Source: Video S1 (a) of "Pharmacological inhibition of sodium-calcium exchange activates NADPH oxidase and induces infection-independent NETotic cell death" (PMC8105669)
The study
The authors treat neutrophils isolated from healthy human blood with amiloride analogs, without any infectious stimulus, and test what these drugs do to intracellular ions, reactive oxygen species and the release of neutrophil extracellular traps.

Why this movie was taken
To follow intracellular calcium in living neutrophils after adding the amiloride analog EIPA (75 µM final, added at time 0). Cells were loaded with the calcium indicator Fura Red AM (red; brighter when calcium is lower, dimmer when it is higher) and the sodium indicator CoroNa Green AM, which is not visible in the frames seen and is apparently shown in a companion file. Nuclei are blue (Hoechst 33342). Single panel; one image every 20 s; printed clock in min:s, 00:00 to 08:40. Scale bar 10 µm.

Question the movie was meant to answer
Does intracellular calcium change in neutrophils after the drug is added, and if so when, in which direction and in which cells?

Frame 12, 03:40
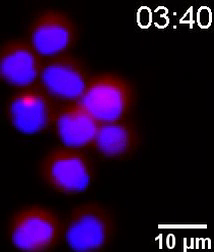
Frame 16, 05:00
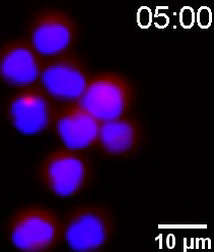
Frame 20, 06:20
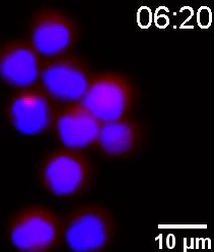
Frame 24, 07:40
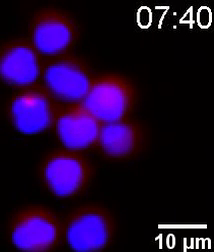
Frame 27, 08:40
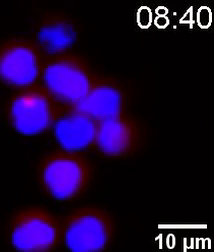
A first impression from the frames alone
Three neutrophils lose most of their remaining Fura Red one after another, each abruptly, after minutes of plateau. Seen: after a flat stretch, three of ten cells each drop by about half to two thirds within one 20 s step, in three successive frames. The upper central cell drops in two stages; the other two drop in one. The central pair touch, but the topmost cell does not touch them, and the oval-nucleus cell lying between it and the upper central cell is spared. Known: Fura Red dims when calcium rises, and store-operated or reverse Na+/Ca2+ exchange entry can be switch-like. Inference: each cell may cross its own threshold after a long shared disturbance of sodium, pH or calcium, giving a delayed, all-or-none calcium entry. Sudden membrane permeabilisation with dye leakage would look the same. Three onsets within 40 s after eight quiet minutes suggest a narrow delay, but the movie ends mid-response.

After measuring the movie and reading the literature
Some drug-treated neutrophils abruptly lose both dyes
In one field of ten human neutrophils, three abruptly lost both their calcium dye and some or all of their sodium dye about eight minutes after the drug, which most likely means that their outer membranes failed; whether the drug caused it is not established.

What is missing comes first: there is no impermeant DNA dye, only one EIPA field, and no single-cell sodium record from vehicle cells was opened. Membrane failure and its cause are therefore inferred.

What is seen: human neutrophils given EIPA lose Fura Red slowly for minutes. Then, at 8:00, 8:20 and 8:40, 3 of 10 cells darken one after another. The topmost falls to 0.28 in one step, the lower central to 0.43, and the upper central to 0.53 and then by a further 0.65, against ordinary step variation of 2-3%. The companion sodium-dye file shows the same cells. CoroNa also falls abruptly in 3 of 3: almost completely in two, but only to 0.65 in the lower central cell. The red profile flattens in all three. One nucleus collapses a frame later and one recoils; the third shows no clear change before the movie stops.

Joint loss of two different dyes is best read as membrane failure, about 80%. It disfavours calcium entry alone, by the first reader's own criterion. The other suggested test, a fall below the calcium-saturated floor, does not decide: the end levels of 0.28-0.43 overlap those of ionomycin-treated cells (0.19-0.43).

Part of the calcium idea survives in 1 of 3 cells. In the upper central cell Fura Red halves at 8:00 with CoroNa (0.98), nucleus and graded outline unchanged; CoroNa leaves at 8:20. A calcium entry just before failure fits, at about even odds, since channel scan order and bleed-through are uncertain. The other two cells cannot resolve an order at 20 s.

No such loss was found in about 12 vehicle cells (red only) or about 7 MIA cells (both dyes). Three of ten against none of twelve is about p = 0.08, so the drug link is plausible and unproven. Nuclei enlarge beforehand, but spared cells and the MIA field enlarge too, so swelling does not mark the cells that fail.

The paper describes smooth average ion changes. Its Fig 3b EIPA panel appears to include the topmost cell after dye loss, offered as an ion change. Whether such cells entered the 20-cell averages is unknown, so no effect on those curves is claimed.

The nearest paper opened shows neutrophils becoming porous within 15 min of ionomycin. Calcium entry before membrane failure is known in ferroptosis. What remains new is an EIPA instance with two-dye timing, in three cells. An impermeant DNA dye at one frame per second, in several EIPA and vehicle fields with and without external calcium, would settle it.

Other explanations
1. Delayed all-or-none calcium entry with intact membrane (the first reader's lead idea), about 10%. For: Fura Red levels alone are compatible with ionomycin, and the lower central cell keeps some CoroNa. Against: abrupt CoroNa fall in 3 of 3, flat profiles, nuclear changes in 2 of 3.
2. Genuine simultaneous calcium rise and sodium fall (the paper's reading of both dyes), about 3% for these abrupt steps. For: it is the paper's account of the slow fall. Against: one-frame loss to near background in two cells.
3. Focus change or detachment, about 6%. For: topmost Hoechst dims at frame 27 and the cluster shifts at frame 26. Against: at frame 26 the topmost cell has lost both dyes while its Hoechst is still about 254 and in place.
4. Bleaching, display or codec artefact, about 1%. Compression blocks are visible over the darkened cells, but the losses are cell-specific and in two separate files.
5. For the upper central order only: one rupture caught between channel scans, or loss of CoroNa bleed-through adding to the second red step, together about 40% of that sub-claim. Against: CoroNa and nucleus are unchanged at frame 25.
6. Cause of the failure: EIPA, light, loading or handling cannot be separated with one field. Vehicle, 0 of about 12, leans against light alone but is not decisive.

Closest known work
Nearest opened: PMC5423591: ionomycin makes human neutrophils porous (PI positive) within 15 min, then DNA leaks. Same: membrane failure on this timescale with a calcium trigger. Left as new: EIPA instead of an ionophore, and the order of loss of two loaded dyes, in 3 cells of one field.
PMC8105669 (source, opened): pictures one such cell, describes only slow average ion changes and NETosis at 5 h.
PMC6138659 (opened): PMA NETosis; chromatin swelling, rounding, membrane rupture at about 116 min. Same: nuclear enlargement first; differs: far slower, other stimulus.
PMC10987646 (opened): in ferroptosis calcium influx precedes loss of membrane integrity. Same order as our 1 cell; other cell types.
Not opened, search openings only: PMC3639988, PMC8869814 (amiloride derivatives cause programmed necrosis in breast cancer cells). PMC7132277 not available.

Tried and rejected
Watershed tracking put the upper and lower central ROIs in the wrong place; replaced by hand-placed discs checked on overlays. Step detector: three false single steps, checked. Dye cloud: none found. Comparison with an ionomycin floor: inconclusive. Nuclear swelling as a predictor of bursting: rejected, since spared cells swell too (left 773 to 933 px, oval 835 to 1040, frames 13-27) and the MIA field swells more (5,469 to 9,777 px in total) with no loss. Spread by contact: three cells cannot show it. Global focus or light change: none.

